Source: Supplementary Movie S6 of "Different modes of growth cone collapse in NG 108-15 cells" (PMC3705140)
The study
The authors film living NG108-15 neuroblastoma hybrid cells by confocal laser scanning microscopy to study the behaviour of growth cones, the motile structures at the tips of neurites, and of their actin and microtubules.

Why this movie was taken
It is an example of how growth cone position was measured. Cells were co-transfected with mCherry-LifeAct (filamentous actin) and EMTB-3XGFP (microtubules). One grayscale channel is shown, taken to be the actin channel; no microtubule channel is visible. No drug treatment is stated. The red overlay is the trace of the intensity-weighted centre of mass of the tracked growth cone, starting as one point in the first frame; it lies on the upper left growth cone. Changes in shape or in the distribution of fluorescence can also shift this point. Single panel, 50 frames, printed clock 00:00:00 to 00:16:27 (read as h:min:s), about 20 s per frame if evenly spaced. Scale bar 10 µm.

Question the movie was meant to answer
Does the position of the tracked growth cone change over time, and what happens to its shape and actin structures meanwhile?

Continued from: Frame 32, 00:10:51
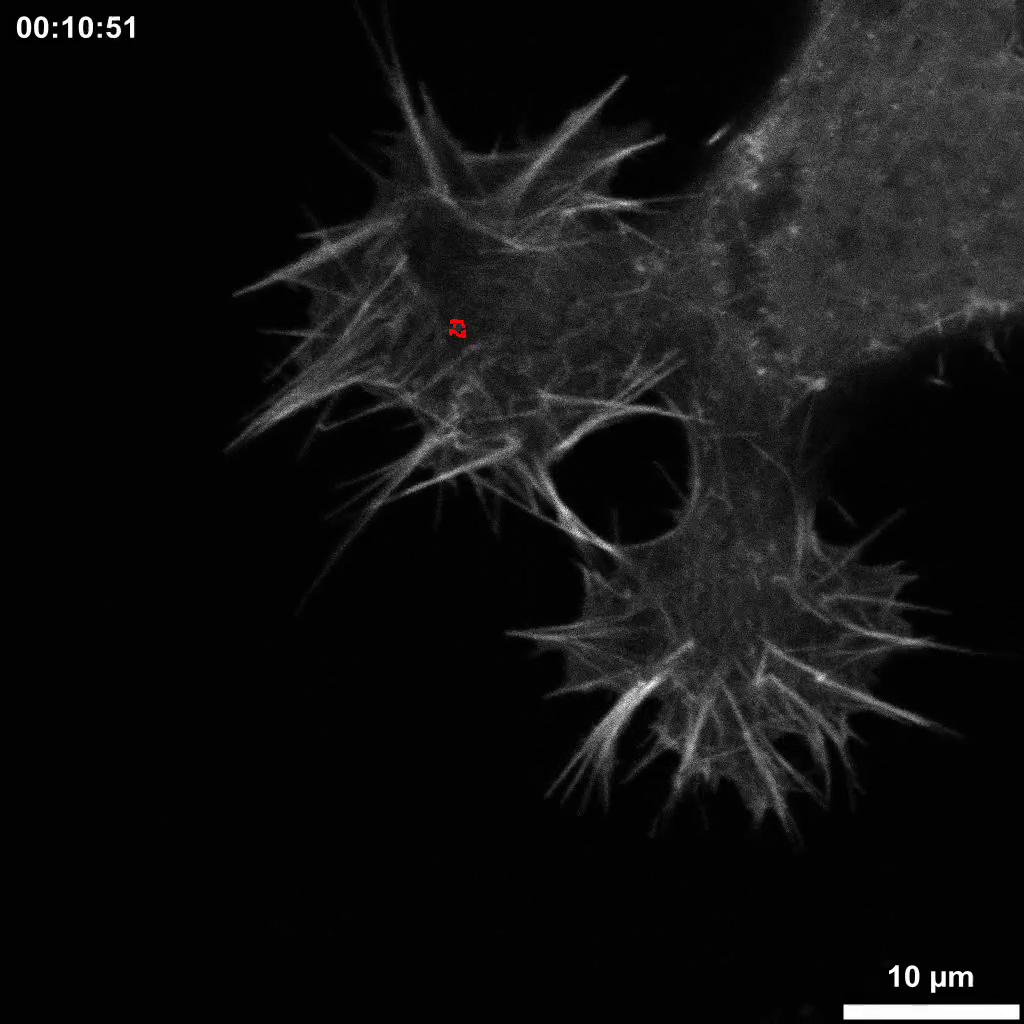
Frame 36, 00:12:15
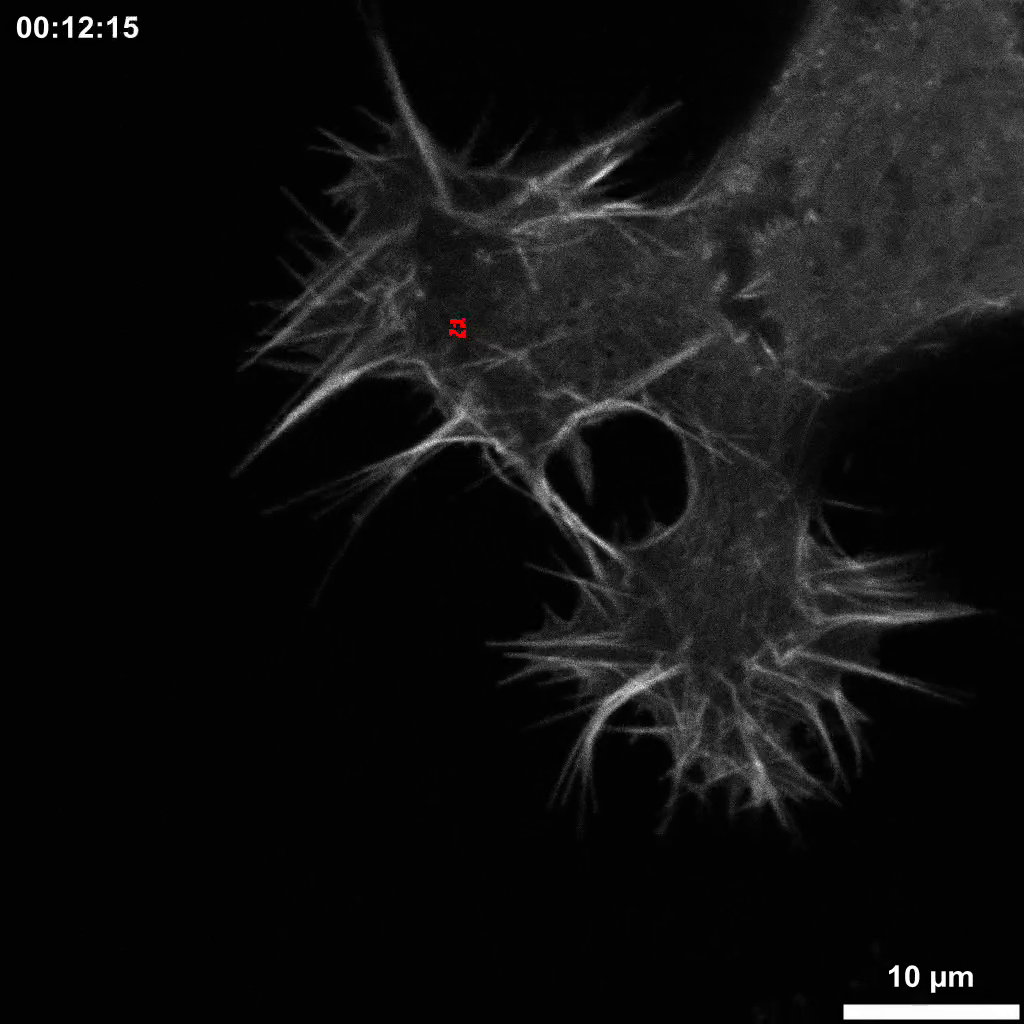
The tracked cone is stripping lamella from its sister-facing side while spreading elsewhere, so it again changes shape without travelling. Over 84 s the tangled actin there largely clears, small filopodia disappear, and the margin withdraws 2-3 µm into smooth arcs lined by bundles and continuous with the linking strands. The sharply bent root opens into one of these arcs. Loss of adhesion under contraction, with actin disassembly, probably explains this.

A distal bundle pivots steadily, its tip sweeping about 4 µm toward the sister. Fresh filopodia and veil extend about 2 µm between it and the far flank, where bundles tilt toward the cell body. The centre of mass stays within its earlier track.

The sister's front hardly advances. A front bundle there bows, while its lateral filopodia fold together on one side and lengthen about 1 µm on the other.

Where the neurite joins the cell body, dim patches that had almost closed by 00:10:51 join into a slit bridged by short actin spikes. Such patches have come and gone since the start and were larger around 00:09:00, so they probably mark basal membrane lifting out of the confocal plane and do not suggest that the neurite is detaching.

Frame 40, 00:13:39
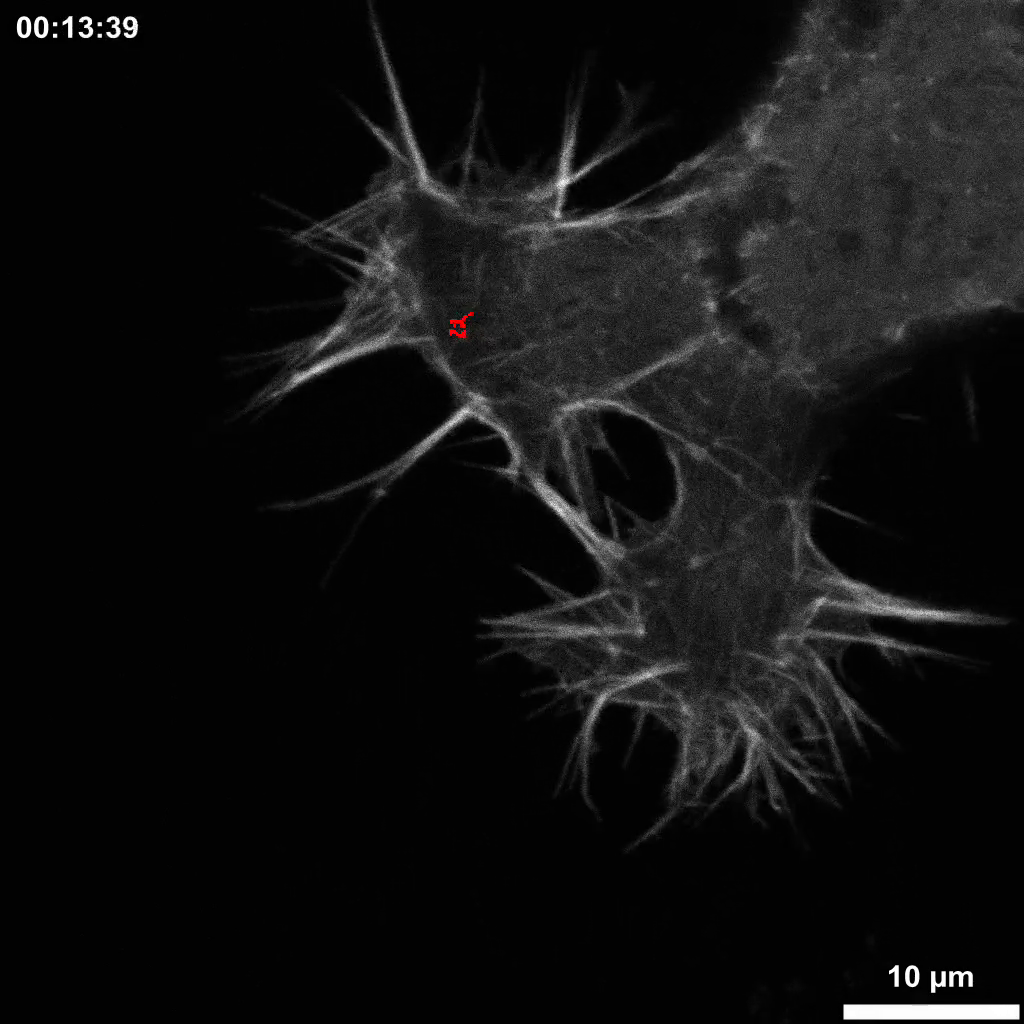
The tracked cone is drawing in its distal lamella and gathering actin into cables, so its weight shifts back. Over 84 s, veil thins at its distal corner, leaving separate filopodia, while tangled actin condenses at the bundle roots. The centre of mass leaves its cluster by about 0.6 µm, toward the neurite and far flank, mostly after 00:12:57. Actin redistribution could explain this without translocation.

On the far flank, the shorter of two bundles leaning toward the cell body pivots until it meets its neighbour, and the two close into a bright loop by 00:12:57. By 00:13:18 the pivoting bundle stands upright and reaches about 5 µm farther, while the other still leans. That is fast for tip assembly alone, so the bundle probably buckled under inward pulling, then straightened or swung into the optical section. The thick distal sheaf swings about 3 µm away from the sister, while splayed sister-facing filopodia zip into one bundle.

Between the cones, spikes lengthen several micrometres across the gap as the linking strands merge into one thicker cable, probably through cross-linking under tension. The sister's front splays, with one filopodium reaching about 2 µm farther, while its lateral bundles gather and extend.

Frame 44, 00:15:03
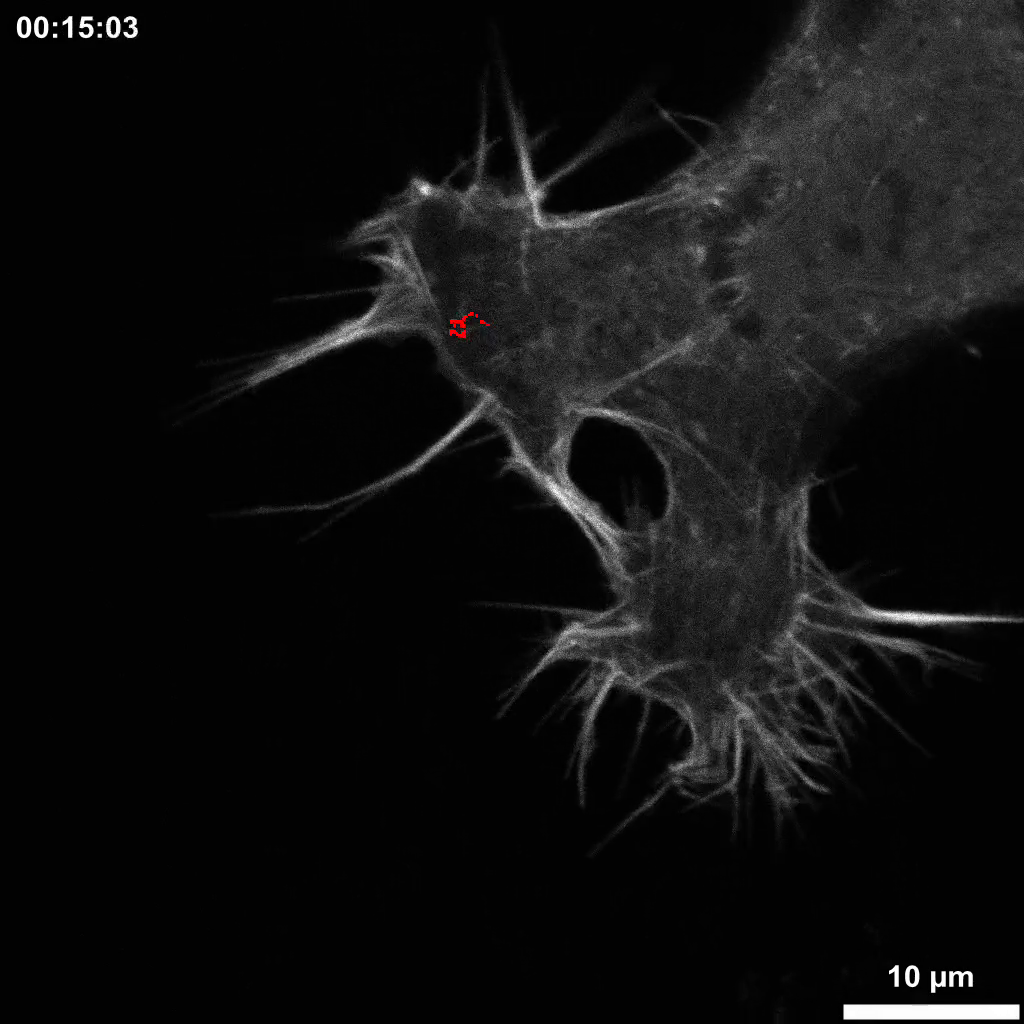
The tracked cone is losing lamella at its distal corner while keeping a few long sheaves, so its actin weight shifts back. The long corner bundle shortens to a bright stub by 00:14:21, losing more than 8 µm in about 40 s and leaving a faint blur along its former line. That is faster than rearward flow usually runs in growth cones, so it probably detached and folded or tilted out of the confocal section. The neighbouring veil withdraws roughly 3 µm and its actin condenses along the central domain, while the thick distal sheaf and the long sister-facing bundle each reach about 3 µm farther. Protrusion and withdrawal are therefore local and simultaneous.

The centre of mass steps another 1 µm toward the neurite, its largest drift so far. Relative to the cell body, LifeAct signal in the distal part of the cone falls by about 30% while that beside the neurite hardly changes, so lost distal actin can explain the drift without translocation.

Between the cones, gap-spanning spikes merge with the linking cable, leaving a smooth, actin-lined opening consistent with tension. In the sister, lateral filopodia gather and front veil retreats into a concave arc, while the longest lateral filopodium grows beyond view.

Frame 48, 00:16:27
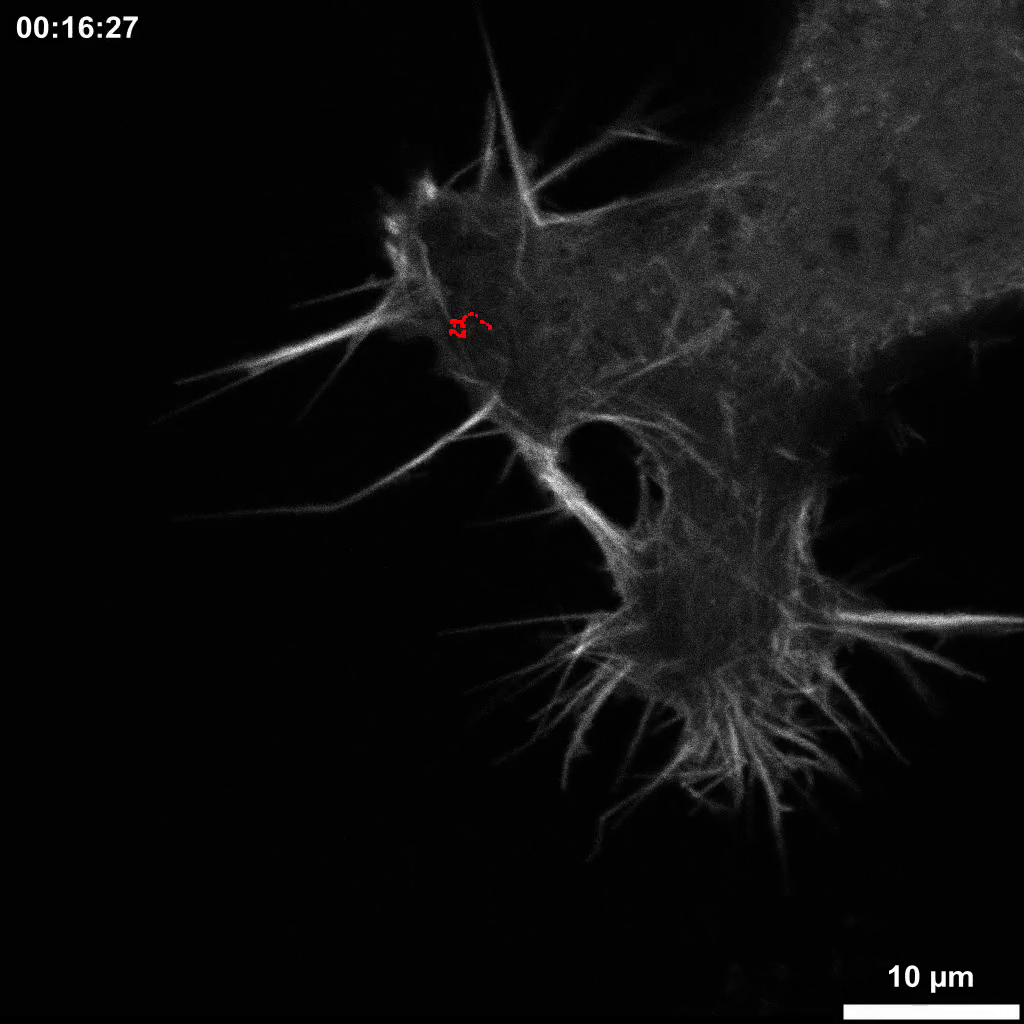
The tracked cone is clearing its last distal-corner lamella while keeping long filopodia, and its backward drift nearly stops. Over 84 s the corner's filopodia shorten to bright stubs and the edge withdraws about 2 µm, probably because bundles lose adhesion and fold or compact as thin veil disassembles. Meanwhile the long sister-facing bundle loses a side branch but gains about 1-2 µm, and a far-flank filopodium grows out of view, so tip assembly continues. The centre of mass shifts only about 0.2 µm. Its whole trace spans little more than 2 µm, so this movie shows extensive remodelling with small net displacement, not clear migration.

The linking cable thickens as the opening beside it narrows by about 1 µm, with sister spikes joining its rim, probably through cross-linking. The sister's concave front refills only partly with veil and filopodia by 00:15:45 and stays notched, while one front bundle reaches about 2 µm farther. The dim patches at the neurite base close, so actin looks continuous from the neurite into the cell body.

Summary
The growth cones appear to remodel through a local balance of actin assembly, rearward flow, cross-linking and adhesion. LifeAct shows the resulting structures, but flow and forces were not measured. At 00:00:00 two cones from one cell body carry veil filled with straight bundles. By 00:04:33 the tracked cone has swung and gathered bundles, and its actin centre has moved about 0.7 µm, mainly distally. The cone with its adjoining neurite covers about a quarter more area by 00:09:27. From 00:06:18 to 00:10:51 its bundles merge, fork and pivot while veil thins in one sector and refills in another. It loses sister-facing lamella mainly between 00:10:51 and 00:12:15, then distal lamella. By 00:16:27 long filopodia and short bright stubs border a bundle-poor centre. Its actin centre drifts toward the neurite mainly between 00:12:57 and 00:15:03. The sister cone also withdraws veil, at about 00:07:21 and 00:15:03; it rebuilds flank veil after the first loss but only partly refills its front after the second. Strands linking the cones merge into a thick cable, and both neurites broaden.

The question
The measured position changes, but only slightly. The centre of mass stays within about 1 µm until 00:12:15, then moves backward, ending about 1.5 µm from its start, with a trace little more than 2 µm across. By contrast, a retracting cone in another movie of the same study is tracked over more than 25 µm in about 10 min. Shape changes far more: the broad, bundle-rich fan at 00:00:00 is still spread at 00:09:27, has lost sister-facing veil by 00:12:15, and is largely stripped at 00:16:27. Bundles pivot, merge, fork, lengthen and shorten throughout. The movie clearly answers whether the tracked point and actin structures change. It answers only partly whether the cone itself moves: a fixed window over the cone and adjoining neurite gives nearly the same trace, so actin gained beside the neurite and then lost distally could produce the late drift without translocation.

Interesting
Both neurites broaden roughly twofold, from about 7 to 13 µm and from 5 to 11 µm, as their fork fills in. Cell-body spreading or lamella regrowth could be absorbing them. I am fairly sure of the broadening in this optical section, but less sure of the cause, since focal drift could expose more basal membrane. Z-stacks with membrane and microtubule markers would test this.

The linking strands become one thick cable as the opening beside it shrinks from about 70 to 17 µm². The cable may be contractile and couple the cones. The thickening is clear; tension is a guess. Laser cutting should cause recoil, while myosin II imaging and inhibition would test its contribution.

The tracked cone's long filopodia, one about 20 µm long by 00:16:27, outlast its veil, while the sister keeps much of its own. Bundles and branched networks may be regulated separately, or the cones may compete for resources. The contrast is clear, but competition is speculative. Local Arp2/3 or formin inhibition, and ablation of one cone, would separate these.

